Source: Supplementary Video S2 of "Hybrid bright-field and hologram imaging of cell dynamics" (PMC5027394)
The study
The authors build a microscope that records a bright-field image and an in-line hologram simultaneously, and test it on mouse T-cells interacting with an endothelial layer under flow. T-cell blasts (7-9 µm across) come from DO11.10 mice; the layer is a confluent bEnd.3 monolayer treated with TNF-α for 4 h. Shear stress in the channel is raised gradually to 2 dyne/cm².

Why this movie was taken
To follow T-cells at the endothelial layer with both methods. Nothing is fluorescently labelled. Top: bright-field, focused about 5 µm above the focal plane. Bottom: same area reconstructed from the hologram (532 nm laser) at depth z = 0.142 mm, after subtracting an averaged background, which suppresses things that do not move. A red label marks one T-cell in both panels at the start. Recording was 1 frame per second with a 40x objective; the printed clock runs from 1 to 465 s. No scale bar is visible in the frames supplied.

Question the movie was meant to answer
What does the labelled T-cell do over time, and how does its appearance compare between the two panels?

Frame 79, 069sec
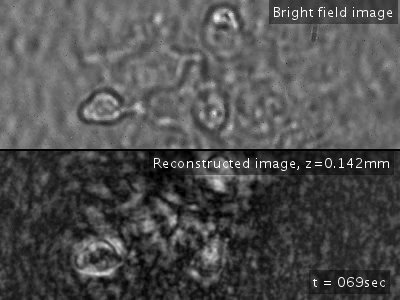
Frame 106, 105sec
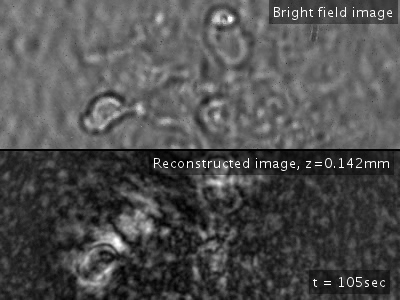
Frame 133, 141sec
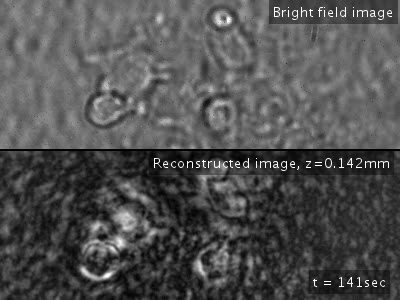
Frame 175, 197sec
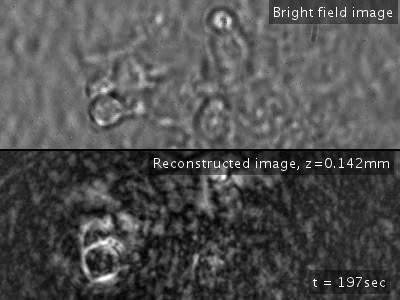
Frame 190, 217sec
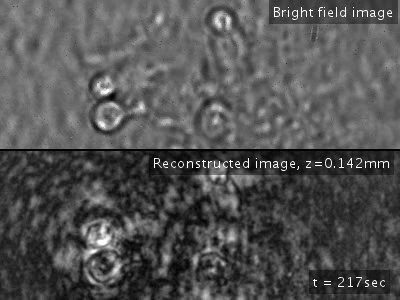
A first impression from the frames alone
The labelled T-cell thins twice at the same site: an apparently failed first attempt, then the event stamped TEM. Frames show the cell forming a faint oval joined to a refractile bead (about 37-141 s). The oval fades while the bead persists (about 197-240 s). The bead then re-extends across the earlier axis (265-325 s), withdraws, and spreads again into nearly the same place before the authors stamp TEM at 385 s. It is known that T-cells on brain endothelium push protrusions in and withdraw them. My inference is that a weak spot in the endothelium was probed, abandoned, then reused. The repeat at one place suggests a property of the site, such as a junction or a pre-opened pore, as well as of the cell. Spreading on top during the first episode remains possible.

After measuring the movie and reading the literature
T-cell foot partly retreats, then the cell crosses
In one T-cell on a blood-vessel cell layer, a thin foot spread out, shrank back by roughly half while most of the body stayed compact beside it, then spread again before the cell crossed, so its return to the same place needs no special weak spot in the layer.

Three tests that the first reader's claim needs cannot be run here: depth of the first foot, a junction or pore marker, and a count over many cells. There is one labelled crossing in one movie. Within that limit, the two spreading phases are real; 'site abandoned, then reused' is not required.

To leave blood, a T-cell pushes a flat foot beneath the endothelial layer and then moves its body through. Here a foot emerges at about 40 s, is large at about 100-220 s, shrinks to a minimum near 300-330 s, and spreads again before the TEM stamp at 385 s. Image change in the foot region rises to 18-22, falls to 2 and returns to 16-22, with controls at 1-3.5 through the cycle and drift at most 0.15 px. The compact body shrinks from about 1100 to 800 px, recovers to about 1150, then collapses to 319-560: most of it stayed compact in phase 1 and went in phase 2.

The leading edge runs from y=47 to 69, back to 47-49 and out to 69, while the body ends near y=27; about half the foot length remains. A second test, using neither a reference nor a continuity rule, found the strongest edge on this path in 22 of 24 images at 255-349 s. Against this, 2 of 24 images (335 and 339 s) lose it, and edges of 1.4-5.1 occur at those rows before and after. I therefore put incomplete withdrawal at about 70%.

Outline overlap (IoU 0.46-0.60) says little about the site, because the body stayed put and 14% of rotated directions overlap as well.

That the first foot was underneath is inferred, about 70%. Its rim contrast (42-51) matches the later foot at the same stage (41-48), but after crossing it is lower (26-33), and the hologram was dimmer in phase 1. An apical lamella remains possible. Why the foot shrank is untested.

The source paper reports the crossing, and Fig. S2 appears to show its end; nothing read in the text, Fig. 2, S1, S2 or S6 gives the two-phase course. The nearest paper I opened counts T-cell foot withdrawal in 11 of 40 cells; a neutrophil that tried, failed and later crossed leaving a tail is also illustrated. What is left is one example of probable partial withdrawal followed by crossing: a new case of a known behaviour, useful mainly as a prompt for z-resolved counts.

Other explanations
(a) Complete withdrawal, then re-entry at the same place (first reader): about 20%. For: two images without a clear edge; outline overlap. Against: 22 of 24 images keep an edge; overlap is expected because the body stayed put and 14% of directions do as well. A weak spot or pre-opened pore as cause is untested: no pore or junction is visible.
(b) Phase-1 foot entirely apical: about 25%. For: dimmer hologram, higher rim contrast than after crossing. Against: similar contrast to the phase-2 foot at the same step. This rival overlaps with the retraction question, so percentages do not add to 100.
(c) Focus, drift or display artefact: under 3%.
(d) A different cell passing beneath: under 5%; the foot grows from and returns toward this body.

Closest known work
Nearest: PMC5810271 (opened). T-cells crossing an endothelial monolayer under flow: 11 of 40 retracted subendothelial pseudopods back to the apical surface on meeting focal adhesions, with DIC plus IRM locating the foot. Same: T-cell foot extended and withdrawn. Differs: depth is shown there; the passages read do not describe partial withdrawal followed by success. 
PMC3634075 (passages): a neutrophil given ML-7 protrudes under the endothelium, fails, starts again at 2:50, leaves a tail, then completes; other neutrophils attempted more than once. Same sequence; differs in cell and drug. 
PMC3777879 (passages): Myosin-IIA-lacking T-cells on bEnd.3 insert pseudopods while the body stays above. Same shape; a knockout failure. 
PMC8121105 (passages): cites T-cell protrusions continuously extending into and retracting from brain endothelium. 
PMC8437435 (keyword passages): neutrophil junctional hotspots; no same-cell retry found. 
Left as new: only a single example of probable partial withdrawal followed by crossing.

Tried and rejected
Depth could not be tested: only one reconstruction plane is supplied. First region used mis-scaled coordinates; redone in a check. A check also crashed before finishing its body counts; not used. Strip 218-228 locked onto the body halo at 134-278 s; discarded, though the absolute-edge test later covered x 214-242 in three strips. Rotation test: uninformative for site preference. Hologram brightness as depth: rejected, confounded by thickness and background averaging. Generic contrast of compact bodies (99-173) against the foot region (69-78) does not separate above from below, because thickness differs. The earlier wording 'never reaches the body' and 'one unbroken line' is withdrawn: 2 of 24 images lack a clear edge. 'Same lab' for PMC5810271 was not checked by a tool and is removed. A neighbouring oval shrinking beside a growing body was not measured.

